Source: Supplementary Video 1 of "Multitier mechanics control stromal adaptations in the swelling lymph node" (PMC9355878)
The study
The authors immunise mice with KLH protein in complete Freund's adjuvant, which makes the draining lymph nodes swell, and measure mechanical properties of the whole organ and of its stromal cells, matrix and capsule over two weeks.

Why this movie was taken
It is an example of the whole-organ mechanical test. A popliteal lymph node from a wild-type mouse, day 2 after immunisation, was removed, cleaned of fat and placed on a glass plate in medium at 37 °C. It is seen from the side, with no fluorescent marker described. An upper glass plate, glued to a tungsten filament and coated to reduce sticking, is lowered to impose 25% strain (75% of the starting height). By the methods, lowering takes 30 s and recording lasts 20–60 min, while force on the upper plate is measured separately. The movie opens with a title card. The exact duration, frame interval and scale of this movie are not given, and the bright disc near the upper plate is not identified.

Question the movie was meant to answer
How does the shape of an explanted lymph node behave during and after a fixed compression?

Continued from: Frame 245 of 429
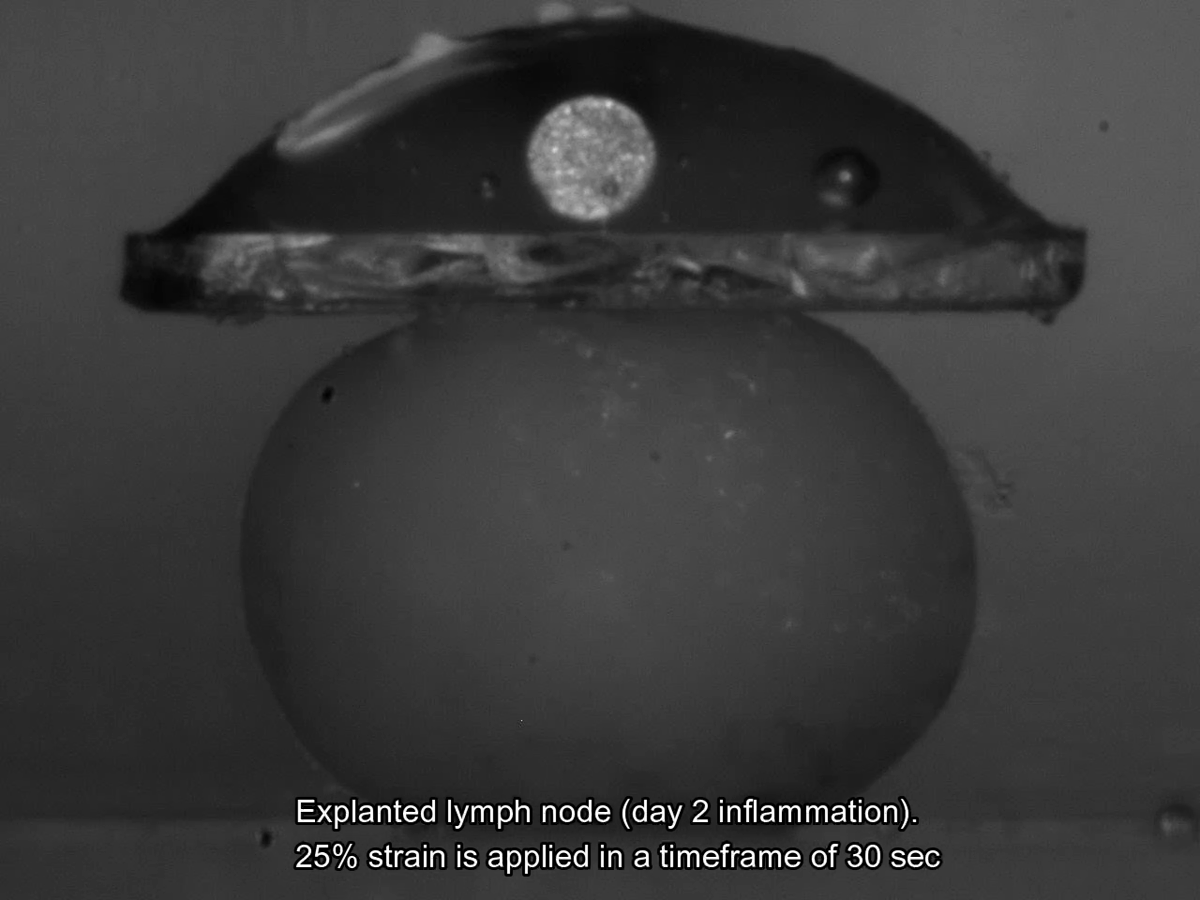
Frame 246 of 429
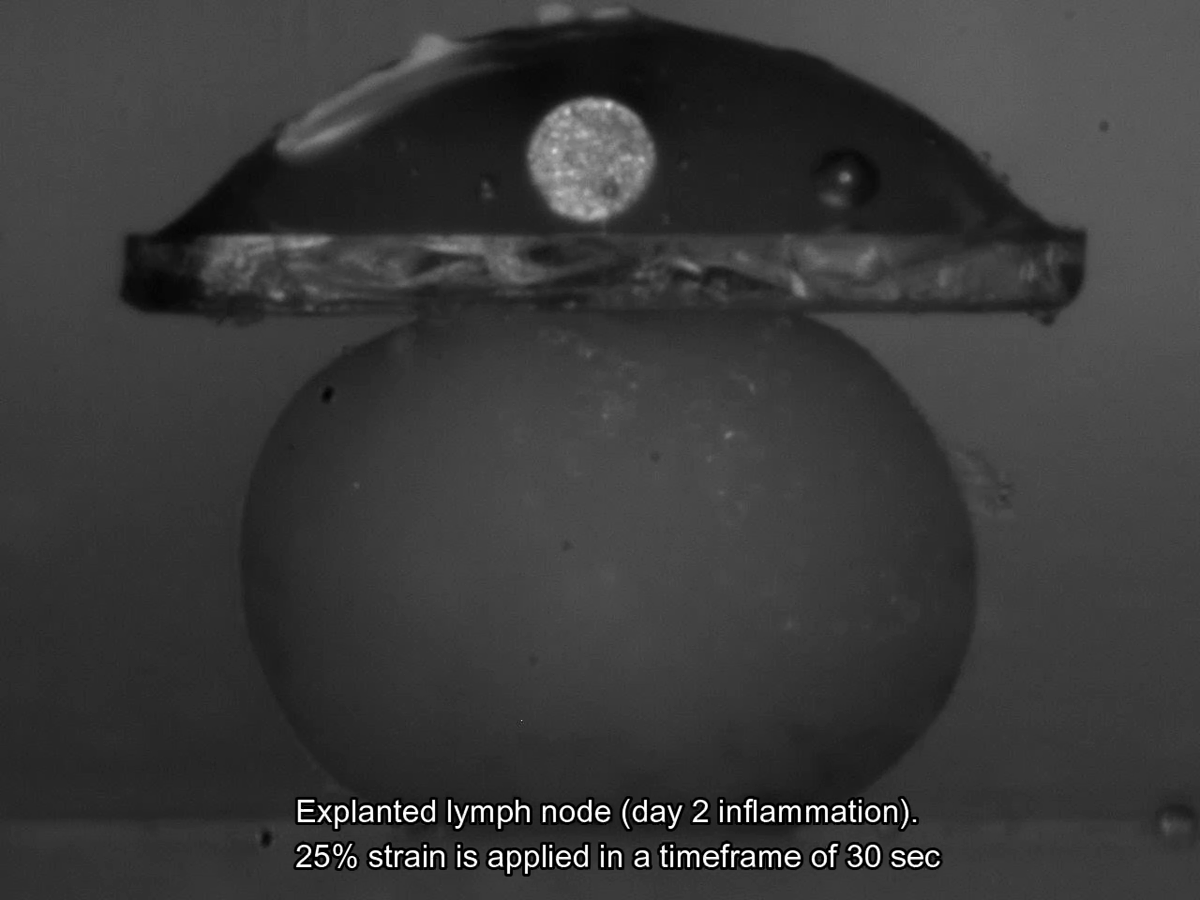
The node has not measurably changed shape in this single frame step. The plate sinks by at most about 0.2% of the original height, in line with its steady descent, while the equator, the contact edge and the surface specks stay within measurement error. The capsule remains smooth, with no sudden slip, tear or buckle at the contact.

If the plate keeps this pace and the whole 25% takes 30 s, one frame covers roughly 0.2 s. At the crawling speeds known from other work, a T cell would move only a few hundredths of a micrometre in that time, and reticular cells could hardly adjust their contractility. The tissue is therefore probably being displaced passively, with elastic stretch and viscous drag in cells, matrix and fluid resisting together. Shape during loading cannot separate these two; the coming hold, together with the separate force record, can.

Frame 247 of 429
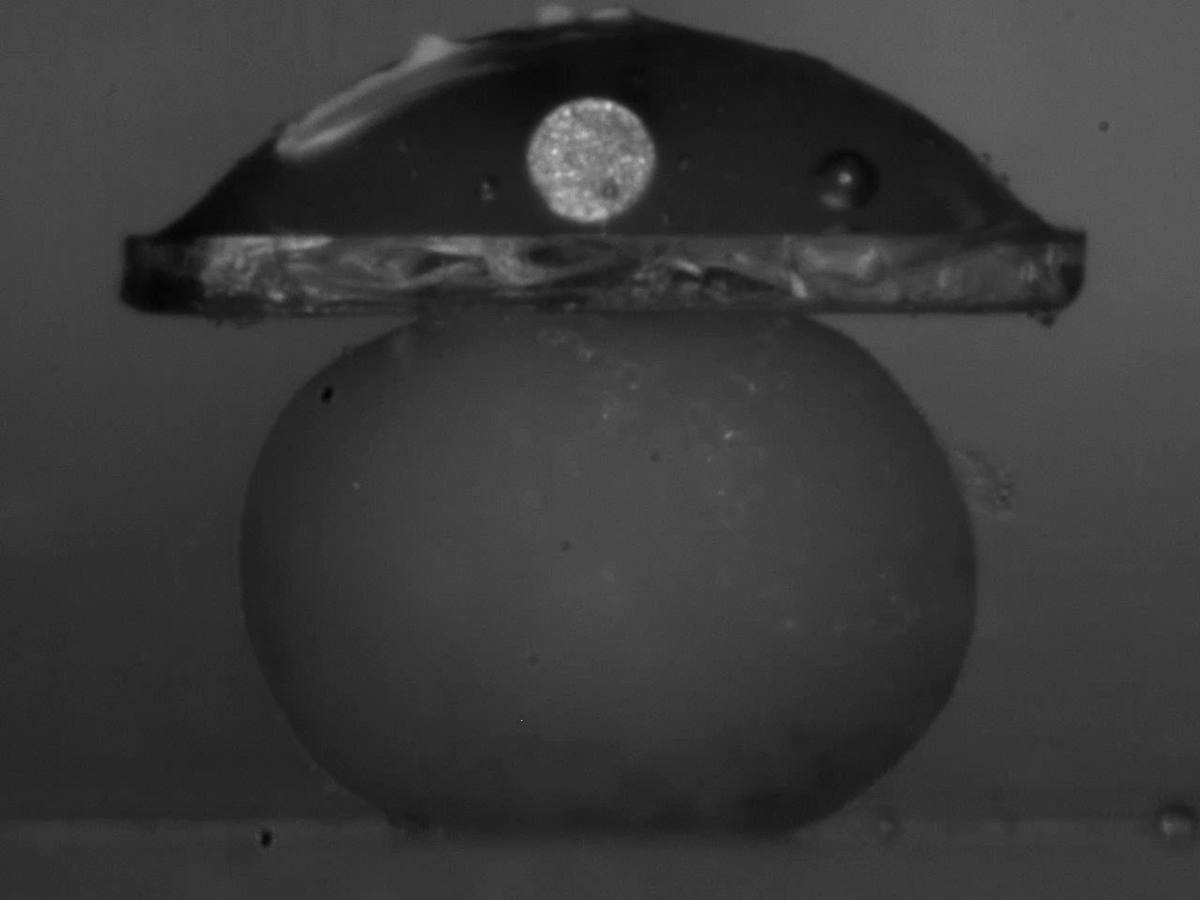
The node itself has not measurably changed in this one frame step: its equator, upper contact and surface specks hold within error. The caption has cleared, however, and exposes the lower pole, which is broadly flattened on the bottom plate. Its contact spans roughly 55% of the equatorial width, similar to the upper contact and nearly twice the lower contact seen before loading. The lower pole has therefore taken up a substantial share of the compression, as the steady sinking of the surface specks implied.

This base has not grown evenly from its starting footprint: the side away from the dark patches has spread about twice as far as the side beneath them, though loose tags blur its starting edge. The node first rested off-centre, so it may simply have settled as it was pressed.

Similar flattening at both ends fits a closed body carrying load from one plate to the other, with the capsule bending flat against each plate while pressure in the packed cells and fluid probably supports its curved flanks. No tear or expelled tissue is visible around the newly exposed base, although clear fluid seeping out would not show. The dark patches could be shadow or uneven tissue, so they do not establish damage.

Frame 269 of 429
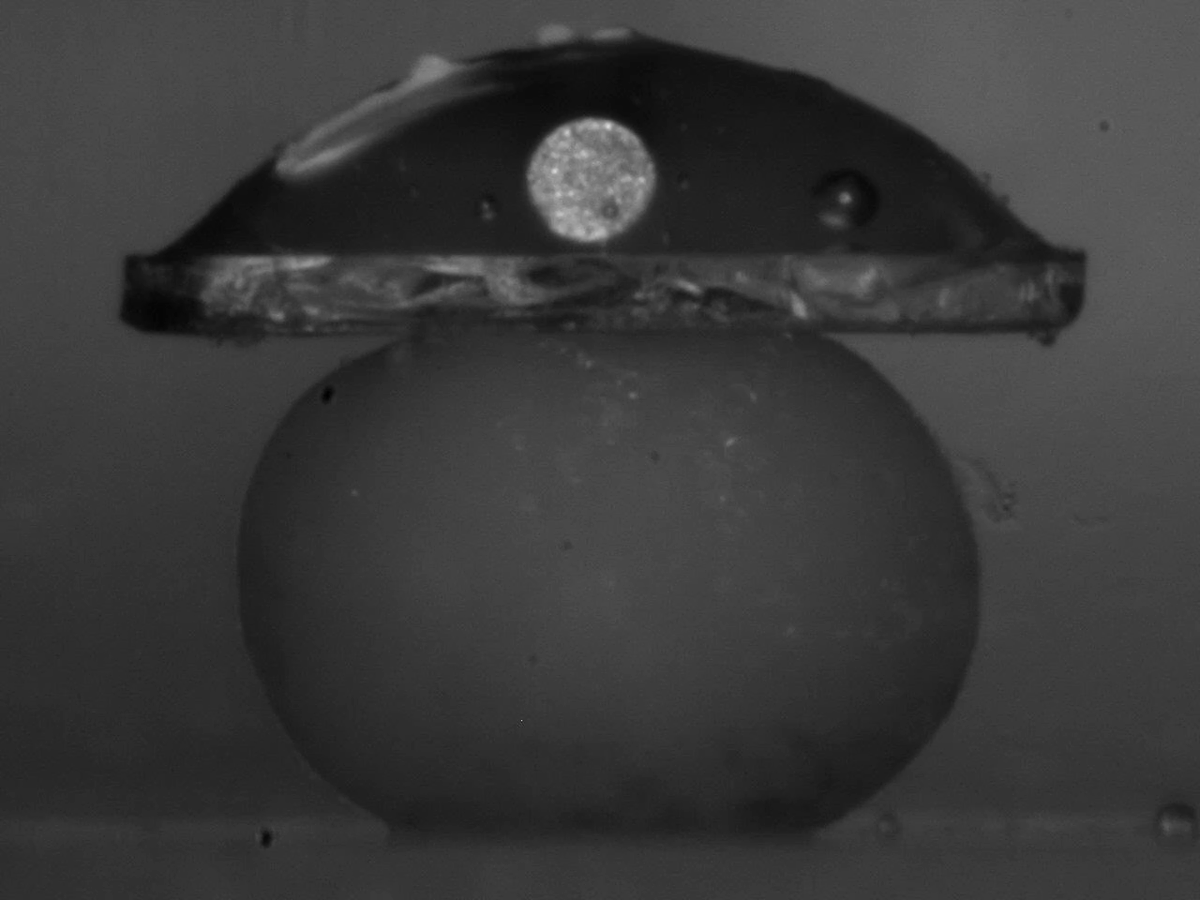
The node is still being loaded, and it now spreads at both ends while bulging modestly at its equator. The plate descends steadily by another 3–4% of the original height, for a total near 18%. The upper contact widens, and the newly visible lower contact also broadens, now almost entirely along the edge beneath the dark patches. Surface specks, high and low, sink by roughly 30% of the plate's travel, so the part above them still takes most of the shortening.

The equator widens by about 0.7%, about a third of what even, volume-conserving spreading would predict. The bulging trend therefore continues without clearly steepening as I expected. Filled-out shoulders, spreading in depth and seepage of fluid remain possible explanations for the shortfall. The capsule stays smooth, with no visible tear or buckle, so it probably still stretches gently around the displaced cells. Relaxation under fixed strain has not begun.

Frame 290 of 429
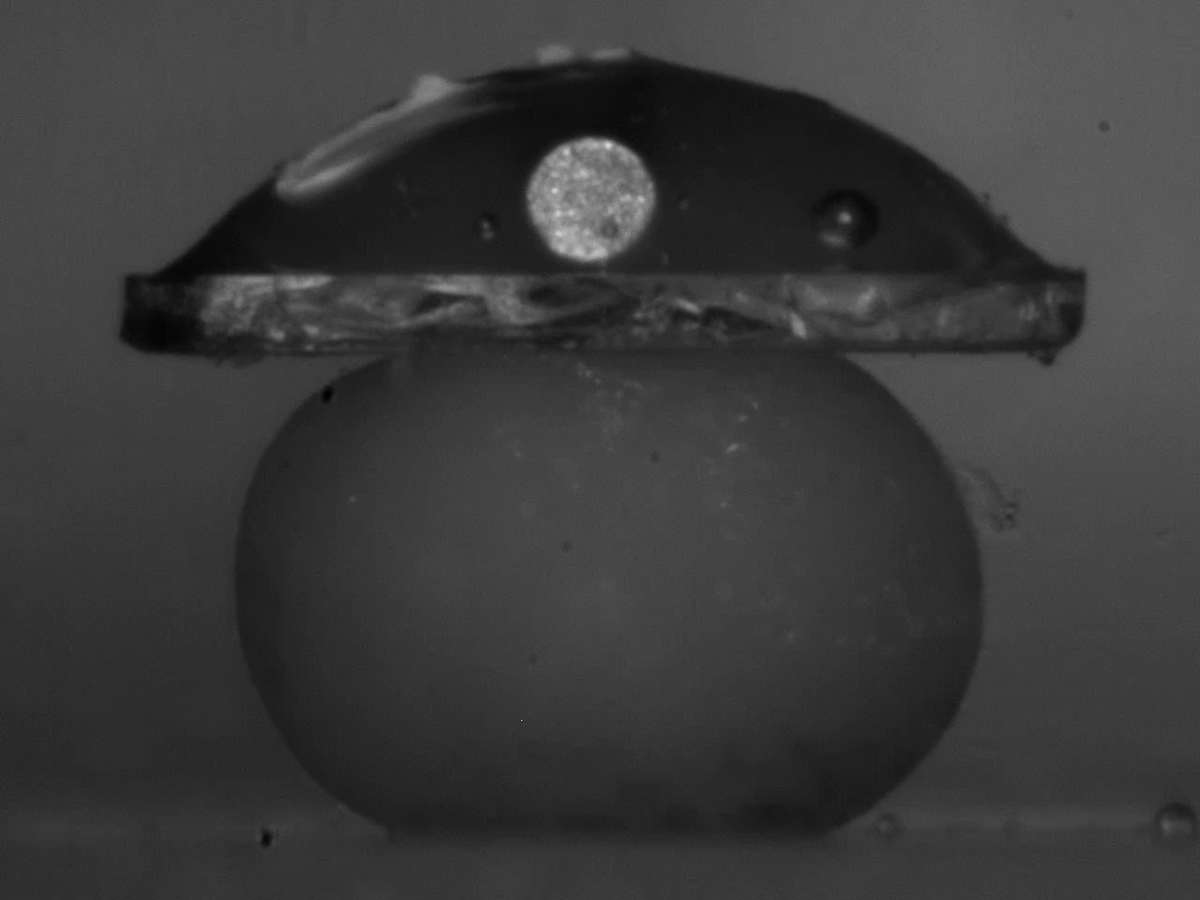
The node continues to accommodate compression by spreading at its ends and bulging gently at its equator. The plate descends steadily by about another 3% of the original height, for a total near 22%, so the fixed-strain hold has not begun. The equator widens by just under 1%, with no clear acceleration, while the contacts broaden, most clearly along one edge of the base.

As a rough estimate, a rounded body becoming a blunt-ended barrel with these proportions would keep its volume to within several percent if it spread similarly in depth. Filling of the shoulders could therefore explain most of the bulging shortfall without substantial fluid loss, though the unseen depth leaves this unproven.

Surface specks sink by about a third of the plate's travel, as in the previous interval, so the way the two ends share the shortening has not visibly changed. The capsule stays smooth, without visible tearing or buckling, probably redistributing load as packed cells and reticular network deform beneath it.

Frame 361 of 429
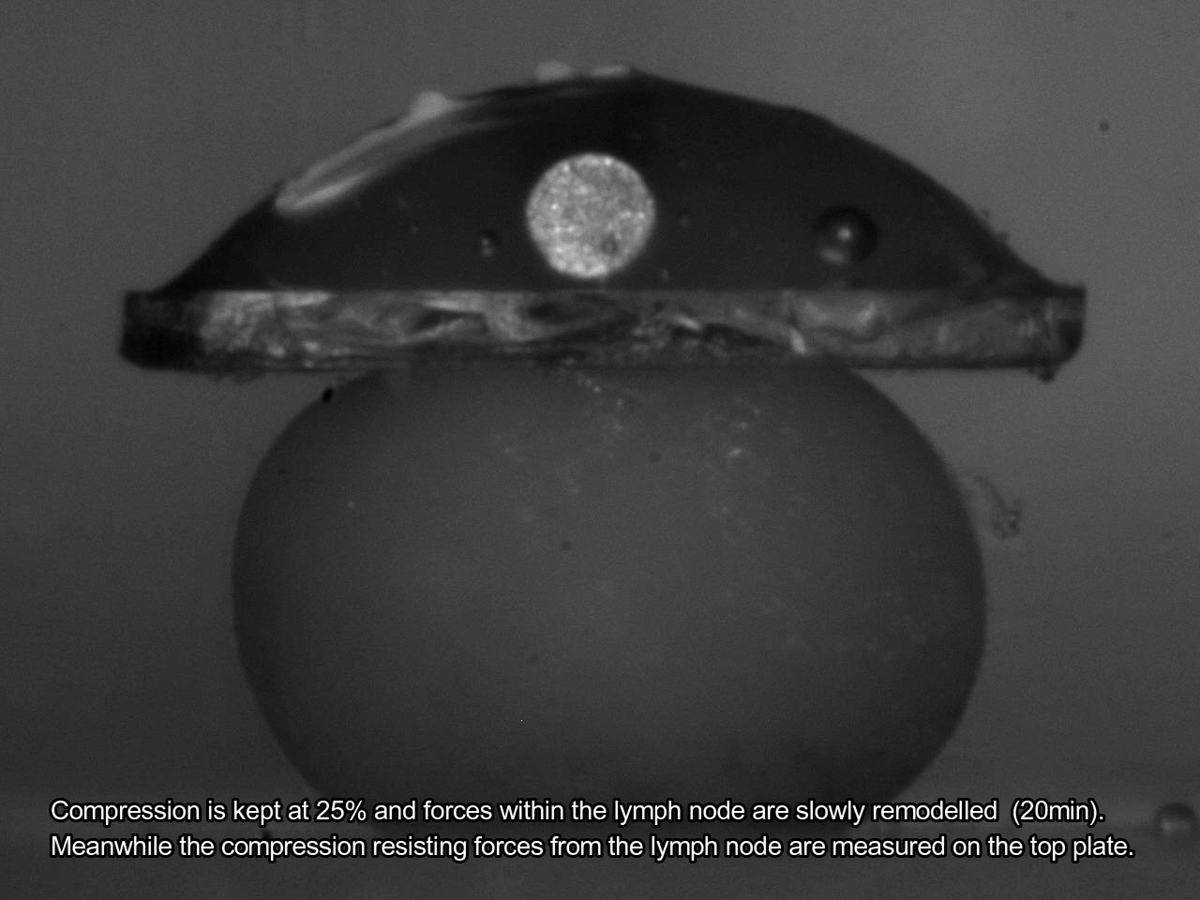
The node completes its visible loading and then stops giving evidence. The upper plate sinks a final 2–3% of the original height, bringing the squeeze to about 24%, close to the stated 25%, and the equator widens by a little under 1%. Specks sink by roughly 30% of this last travel, so the part above them still takes most of the shortening. The plate is not seen slowing to a halt: it is still descending in the last moving frames, skips a small step, and the picture then freezes.

Everything after that, under the caption about 20 min of force remodelling, repeats one still image with the same grain. The unmoving flanks, contact and specks therefore cannot show that the node holds its shape: creep, collapse or rebound during the hold would all be missed.

With height fixed, stress in the real node could fade through cell rearrangement, fibre slip, fluid flow or changed reticular-cell contractility, and 20 min would give lymphocytes time to move many cell lengths. None of this is recorded here. The end-of-loading outline still makes rapid, large fluid loss during loading unlikely if depth changed like width.

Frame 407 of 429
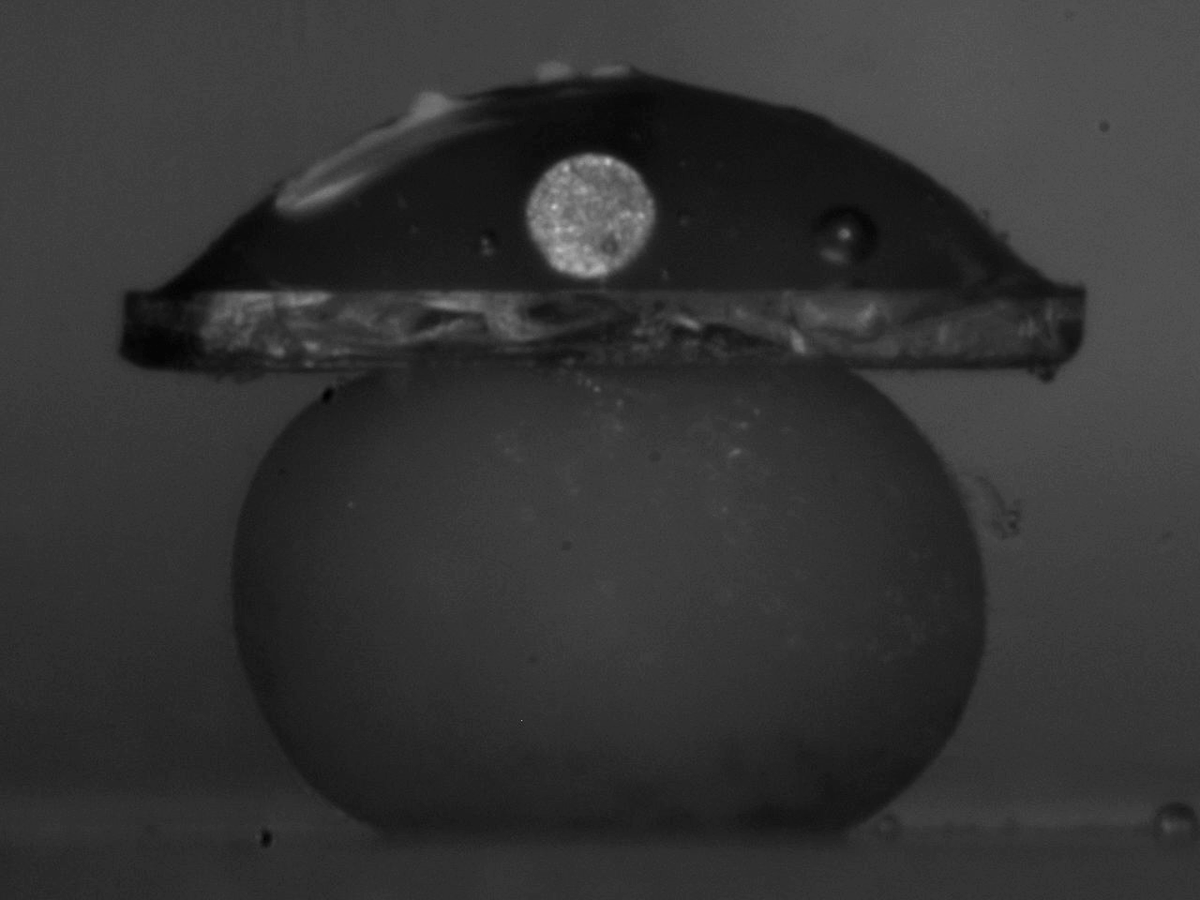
The node appears in the same frozen picture taken at the end of loading, so its unchanged flanks, contacts and specks are no evidence that it resisted creep or kept its shape under load. The slight dimming is shared equally by the surrounding medium, so it is not a tissue change either.

With the caption gone, the still does expose the base at the end of loading. Its contact is just over 60% of the equatorial width, up from roughly 55% mid-loading and close to the upper contact. A blunt-ended barrel of these proportions has roughly the volume of the starting ovoid, within several percent, if depth changed like width. This strengthens the view that cells and fluid were mostly redistributed within an intact capsule during the squeeze rather than expelled, though modest seepage would fit too.

How the node behaved afterwards is unrecorded. Stress may have fallen through lymphocyte rearrangement, slipping fibres, internal fluid flow or adjusting reticular-cell actomyosin, with or without a change of outline; the force record, and real frames from the hold, would be needed to tell.

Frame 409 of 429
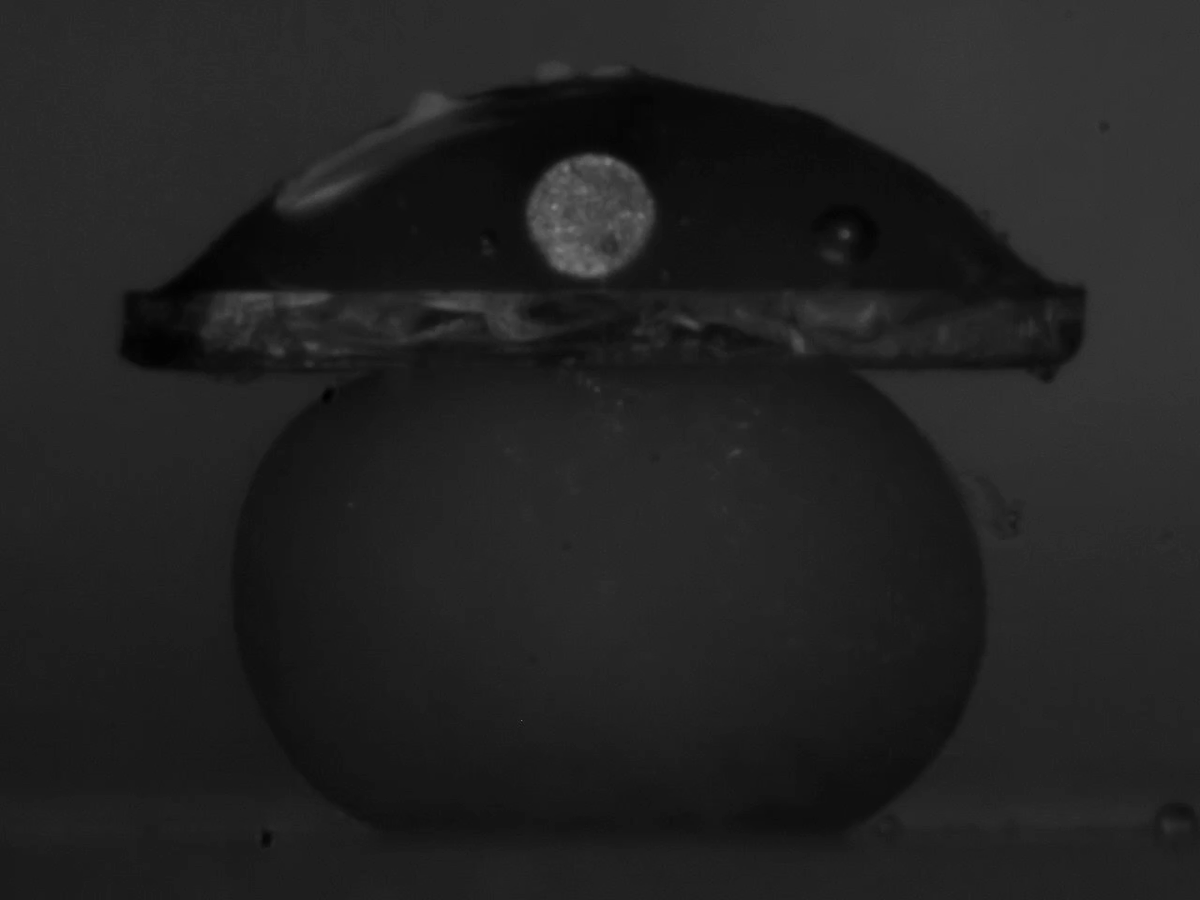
The node shows nothing new: the same frozen end-of-loading picture is fading out. Node, plates and medium darken together and in the same proportion, so the fainter specks reflect neither tissue loss nor cell death.

No hold time can be read from these frames, because repeated copies of one image are neither real-time nor sped-up recording. That matters for the biology: seconds would allow fast fluid shifts and passive fibre or cell slip, whereas the stated 20 min would also allow lymphocyte crawling and changes in reticular-cell actomyosin. In other work, reticular-network tension does follow actomyosin: three days after a different immunisation, both myosin phosphorylation in reticular cells and recoil after cutting were reduced (PMC9355877). Whether such changes relaxed stress in this node cannot be seen here.

